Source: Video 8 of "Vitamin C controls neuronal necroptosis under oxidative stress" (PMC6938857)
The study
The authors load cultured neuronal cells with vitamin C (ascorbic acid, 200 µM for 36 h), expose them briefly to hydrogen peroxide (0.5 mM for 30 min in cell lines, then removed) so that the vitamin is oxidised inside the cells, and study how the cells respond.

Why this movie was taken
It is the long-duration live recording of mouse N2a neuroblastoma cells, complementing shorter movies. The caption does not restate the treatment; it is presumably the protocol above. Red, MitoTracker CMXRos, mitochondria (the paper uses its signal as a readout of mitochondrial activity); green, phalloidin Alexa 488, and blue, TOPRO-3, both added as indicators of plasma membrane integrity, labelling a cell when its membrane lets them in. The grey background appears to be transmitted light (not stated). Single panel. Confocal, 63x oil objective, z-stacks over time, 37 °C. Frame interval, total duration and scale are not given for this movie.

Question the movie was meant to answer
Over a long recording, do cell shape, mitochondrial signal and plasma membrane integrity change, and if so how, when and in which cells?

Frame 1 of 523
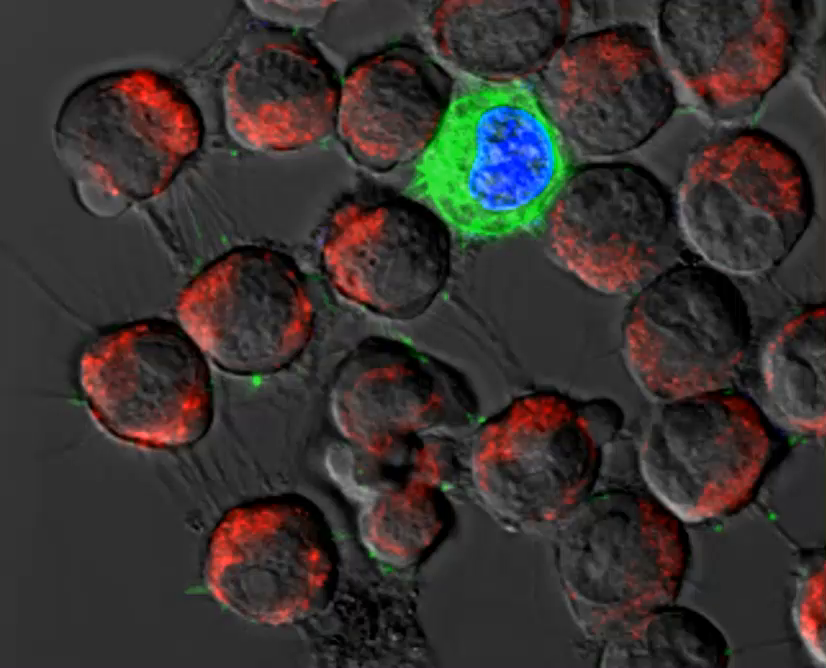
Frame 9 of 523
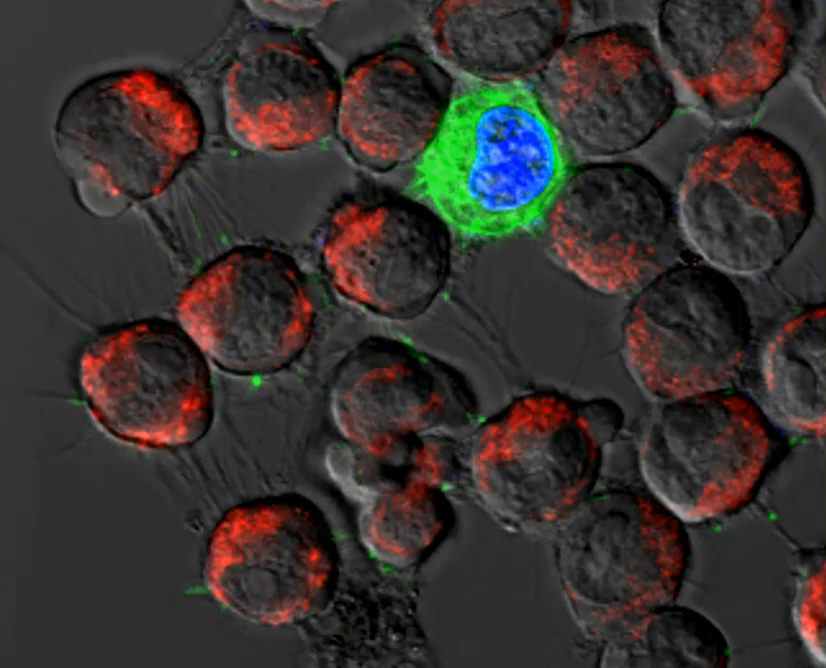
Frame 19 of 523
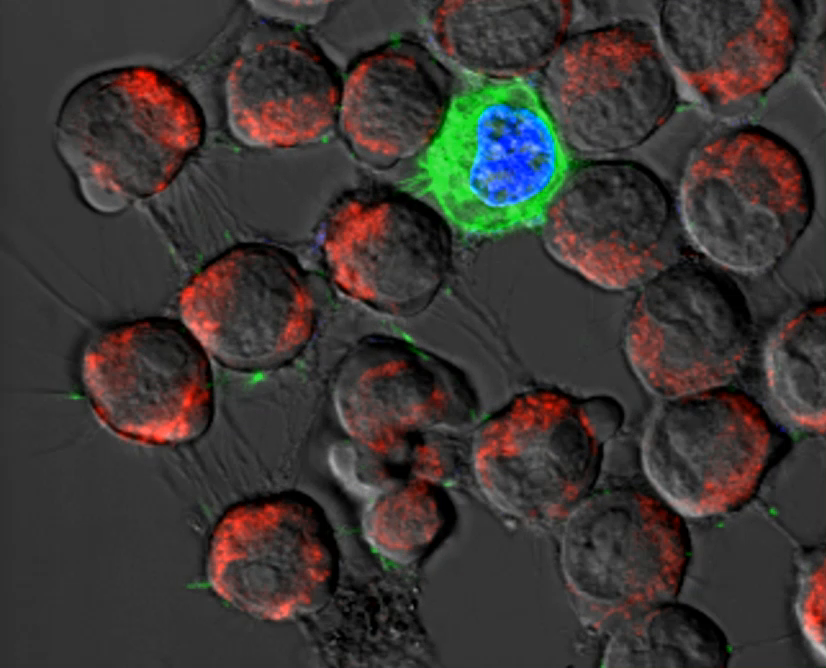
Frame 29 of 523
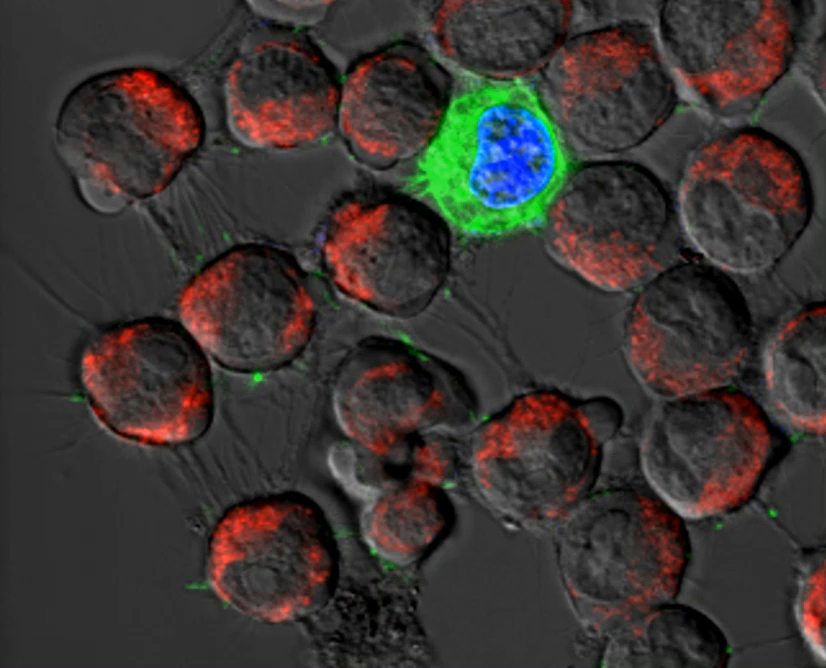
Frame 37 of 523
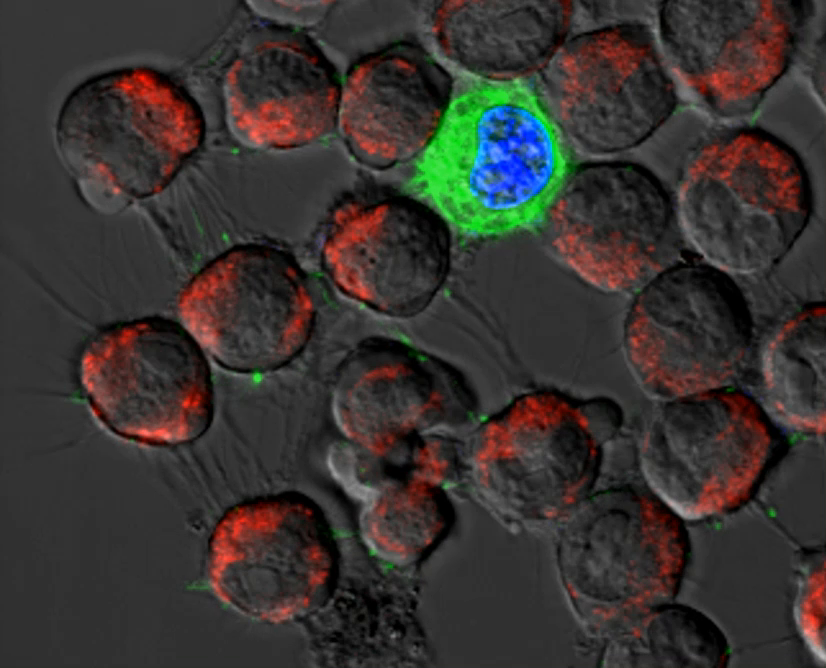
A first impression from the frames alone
The cells most heavily loaded with CMXRos lose it fastest and die, raising a phototoxicity rival. Seen: the bright edge and inner cells lose CMXRos selectively and then lyse, whereas many initially dimmer cells keep label and stay sealed. Established: light-excited CMXRos can damage mitochondria. Inference: dye dose multiplied by light could select which cells die. High initial mitochondrial potential, or free-edge position giving more exposure to peroxide, could equally do so. One survivor matching doomed cells in brightness shows loading alone is insufficient.

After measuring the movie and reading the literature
Brightest-stained cells die first; light damage remains untested
In one field of 15 cells, the six that died had started among the eight brightest for a mitochondrial dye and lost it faster than every survivor, but the decisive no-light and no-dye controls do not exist, so whether the dye and light killed them cannot be told.

The tests that would decide the cause, the same imaging without dye, without light or without treatment, do not exist among these movies. The first reader's phototoxicity rule also failed to repeat in the two other movies that could be measured. What follows is a confirmed pattern in one field with an untested cause.

Seen: of 15 intact N2a cells, six take up phalloidin during the recording and nine do not. The six are among the seven brightest in CMXRos at the start. All six lose label faster than all nine survivors, from the first few timepoints and in every window tested. They keep 40-50% at timepoint 20, when survivors keep 70-104%; leakage begins only at timepoint 40. Uniform bleaching or fading cannot give this split.

Limits: one survivor is brighter than four of the dying cells. Survivors fade later too; some reach the early rates of dying cells and fall to about a fifth of their start without leaking. The decay therefore ranks who leaks first in this recording; it may not mark final fate.

Could dye and light be choosing the victims? CMXRos is a known photosensitiser. Here decay rate rises with brightness even among survivors, and brightness still predicts rate once crowding is allowed for. The paper's own unimaged EGFP control cells show about 11% death at 3 h with no rise at 4 h, while this field gains six leaky cells after 3 h. These points favour light.

Against it, equally bright cells differ two- to threefold in rate, and dying cells keep or raise their rate after becoming as dim as survivors, although cumulative damage could do this. Unimaged wild-type cells in another experiment reach about 50% death by 3 h, and MLKL loss abolishes it, so treatment alone can kill. In the shorter N2a movie the brightest of 11 cells keeps label longest; in 16 HN33.11 cells there is no relation, with different stages and probes.

Less crowded cells are also brighter (rho 0.87) and all the dying cells lie left or centre, so position is entangled with dye load. After allowing for brightness, position still predicts fate.

My best estimate is 45% that brightness marks cells already committed by treatment, 30% that light and dye select or hasten, 20% that position acts itself. More mitochondria predicting death is known for TRAIL in HeLa cells, and CMXRos photodamage is known. Only the ranking within this field is new.

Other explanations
1. CMXRos plus light selects or hastens death, about 30%. For: the dose-rate correlations above; the late rise in death compared with Fig. 6B; known CMXRos photosensitisation; TOPRO-3 in the dead cell falling to 32% by timepoint 30, compatible with a large light dose but also with dye loss or focus. Against: B and G decay at 0.017 while equally bright A, J, K, N decay at 0.037-0.048; rate does not fall as dye falls (cumulative damage could mimic this); no repeat in 2 movies.
2. Free-edge position or low crowding acting on its own, about 20%. For: position (x) AUC 0.94, and x predicts fate after brightness (partial -0.54, slightly stronger than brightness after x, 0.46). Against: among 9 cells with 0-1 contacts, 3 survive (B, G, I; G and I are near the frame border); contact adds little to brightness for fate (0.20) or rate (0.02). n=15 cannot separate them.
3. Uniform bleaching, focus or display fade, under 5% for the split. The survivors' trend predicts 20-25 units left in doomed cells; 11-17 remain, residual SD 1.5. Bleaching may add to the loss in every cell.

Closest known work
Nearest: PMC6009383 (opened, abstract only): CMXRos with confocal laser depolarises mitochondria; irradiating all of them gives necrosis in 143B cells. Same dye and light mechanism; differs in deliberate irradiation and no comparison of brighter with dimmer cells.
PMC5785974 (opened, passages): HeLa cells with more mitochondria die more readily after TRAIL, measured with MitoTracker Green reported to have negligible phototoxicity. Same brightness-fate direction without light damage; differs in stimulus and death type.
PMC11853634 (opened, passages): laser with red mitochondrial dyes including CMXRos causes a reversible shape change in fibroblasts; no death ranking.
PMC6938857 (source): label loss before rupture.
Left as new: only the per-cell ranking in this field (6 of 15 cells).

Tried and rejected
Fixed offset plus uniform bleaching. Saturation. First red measure, R minus min(G,B), went negative in permeabilised or crowded regions and was replaced. Distance from the first dead cell and wider neighbour counts did not separate fates. My earlier statement that dim survivors lose only 0-0.013 was too narrow and is corrected to -0.007 to 0.036; my earlier count of two bright survivors is corrected to one within range plus one just below. Searches on edge protection and hyperpolarised cells found nothing close.

